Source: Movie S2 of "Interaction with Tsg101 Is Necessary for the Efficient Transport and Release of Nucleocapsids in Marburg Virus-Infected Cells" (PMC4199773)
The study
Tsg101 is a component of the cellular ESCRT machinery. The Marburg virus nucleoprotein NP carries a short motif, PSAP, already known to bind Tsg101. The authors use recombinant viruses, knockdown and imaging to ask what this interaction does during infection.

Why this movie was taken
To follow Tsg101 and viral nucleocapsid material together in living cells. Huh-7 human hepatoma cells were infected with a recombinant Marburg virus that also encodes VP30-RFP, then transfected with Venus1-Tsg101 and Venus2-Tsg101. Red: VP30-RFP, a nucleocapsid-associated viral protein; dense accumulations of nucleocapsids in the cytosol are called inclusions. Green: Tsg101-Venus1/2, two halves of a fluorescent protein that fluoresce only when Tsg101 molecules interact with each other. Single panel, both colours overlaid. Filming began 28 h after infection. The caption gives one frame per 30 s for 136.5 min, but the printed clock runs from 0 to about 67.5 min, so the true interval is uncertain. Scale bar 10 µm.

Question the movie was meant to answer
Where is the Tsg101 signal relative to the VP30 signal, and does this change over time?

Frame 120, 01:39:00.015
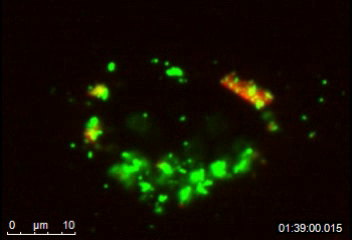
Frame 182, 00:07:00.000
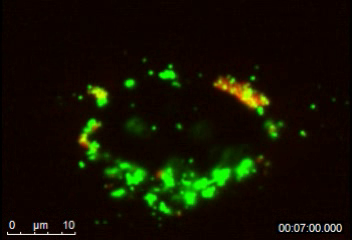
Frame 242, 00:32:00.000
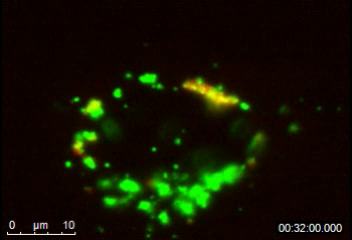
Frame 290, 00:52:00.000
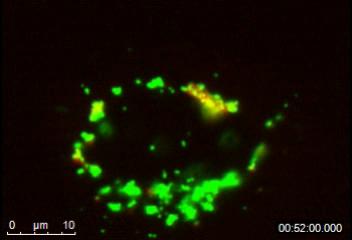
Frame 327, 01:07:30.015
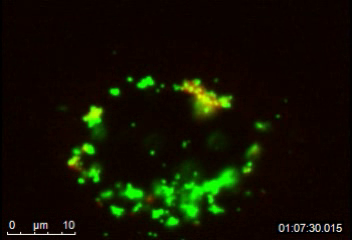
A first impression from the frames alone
One VP30 speck appears to change from VP30-only to strongly Tsg101-positive. Seen: around frames 159-215 a small speck near the right end of the perinuclear band carries mainly VP30 signal. It stays VP30-dominant at about frames 233-252, carries both signals at 261-271, and keeps both to the end. The earlier notes record only the final overlap, not the conversion. Frame 252 is sharp and still VP30-rich, while 271 is also sharp and clearly mixed, so focus alone does not easily explain the change. Inference: Tsg101 may load onto this unit within several minutes, which is more informative than averages over a large inclusion. Alternatives are a Tsg101 punctum sliding over it in depth, or two different specks being taken for one.

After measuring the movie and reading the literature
A viral speck overlaps more with Tsg101 dots
One small patch of Marburg virus material, said to change from "virus only" to "virus plus Tsg101", in fact already had Tsg101 beside it; its overlap with Tsg101 then rose and stayed high, but one speck in one plane cannot show how or whether the two are bound.

What decides this question cannot be run here: the movie has one optical plane, and no live PSAP-mutant movie with Tsg101 exists. So neither binding nor its cause is tested, and everything below concerns one speck in one cell.

The claim was that a VP30 speck changes from VP30-only to strongly Tsg101-positive. I tracked it over frames 159-327 without a large jump. Its green/red ratio is 1.08 before frame 253 and 1.86 from 262 on. Comparing only sharp frames, it goes 0.95, 1.14, 1.36, 1.74, 1.93, so the rise is not a focus effect. Channel offset is at most a pixel or so, and large inclusions changed much less over the same interval; 0 of 6 other usable red maxima gained comparably.

The starting state was misread. Tsg101 lay 0.3-0.6 um from the red centre from frame 159, and at frame 252, called VP30-rich, green lobes cap a red one. A further green dot stands between band and speck at 252-256 and has closed in by 260. At 311-326 one green peak lies over the VP30 while others still stand beside it.

My reading, at about even odds, is that separate Tsg101 dots gather and shift over this speck. Several measurements go against a clean arrival. A ramp over 232-294 fits better than a step. The incoming dot carries 750-1140 counts, whereas green rises by 1550, 2500 or 3230 in discs of 3.5, 5 or 7 px; the widest already contained that dot, so relocation alone does not explain it. About 7% of comparably green places elsewhere gained as much. Closing-in coincides with loss of focus. Gradual accumulation therefore stays open; TSG101 does accumulate slowly on single endosomes in PMC6062606. In Movie S3, neither of two inspected encounters at one speck left a lasting gain.

The paper already says that Tsg101-positive granules increasingly accumulate in inclusions. Figure S2A shows this very cell, the speck unmarked and still two-coloured. Figures 8E and 9 show in fixed cells that Tsg101 association needs the PSAP motif, and Figure 10 draws it. What remains new is one time course and one correction, plus a timing detail: the clock runs at 60 s per picture before frame 165 and 30 s after. The finding is a partly misread instance of the paper's own result, scored low.

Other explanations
Probabilities for the remaining half:
(1) Gradual loading or gradual brightening of Tsg101 already at the speck, about 25%. For: ramp 232-294 beats the step, focus-matched sharp frames rise steadily, wide-disc gain; PMC6062606 finds TSG101 accumulating slowly on endosomes. Against: discrete dots remain visible.
(2) Mainly out-of-focus or neighbouring light from the growing bright band and the body above, about 15%. For: wide-disc gain and the crowded site. Against: the ratio stays high in sharp frames and in a 1.5 px disc.
(3) Two specks mistaken for one, about 5%. Against: continuous track; a second faint red speck lies nearby until about frame 189.
(4) Channel shift, saturation or scaling alone, about 5%. Against: checks.
Pure overlap in depth without binding is not separable from the best reading and may be as likely as real contact; S3 shows touches that do not last.

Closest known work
PMC4199773 (opened; nearest): the same cell and phenomenon, granular Tsg101 accumulating in inclusions, stated qualitatively; left as new is only one speck's time course and the correction that it was not VP30-only. PMC9333320 (opened, Tsg101 passages): review citing NP recruitment of Tsg101 and IQGAP1; no kinetics. PMC6062606 (opened, passages): TSG101 rises slowly and linearly on single EGF-positive endosomes; no virus; supports the gradual rival. PMC2897605 (attempted, not in the open collection): the title, seen in a reference list, says Tsg101 is recruited by a nucleocapsid-protein late domain. PMC3217271 (abstract only): complementation with filovirus VP40. PMC12607913 (abstract only): MARV nucleocapsid imaging, no Tsg101 in what was read.

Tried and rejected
Came out against a clean docking event: ramp beats step; focus-matched sharp frames show a graded rise; wide-disc gain of 3230 counts exceeds the 750-1140 of the incoming dot; 7% of matched places gained as much; S3 encounters at frames 57-61 (G/R 0.74, 0.78, then 0.66) and 102-110 (0.69, 1.06, then 0.75) left no lasting gain. My earlier statement that the gain was about what one or two dots predict holds only for the smallest disc sizes and is withdrawn as support. Rejected as sole cause: focus, channel shift and global brightening, identity swap. Not runnable: z position, PSAP-mutant live imaging with Tsg101.

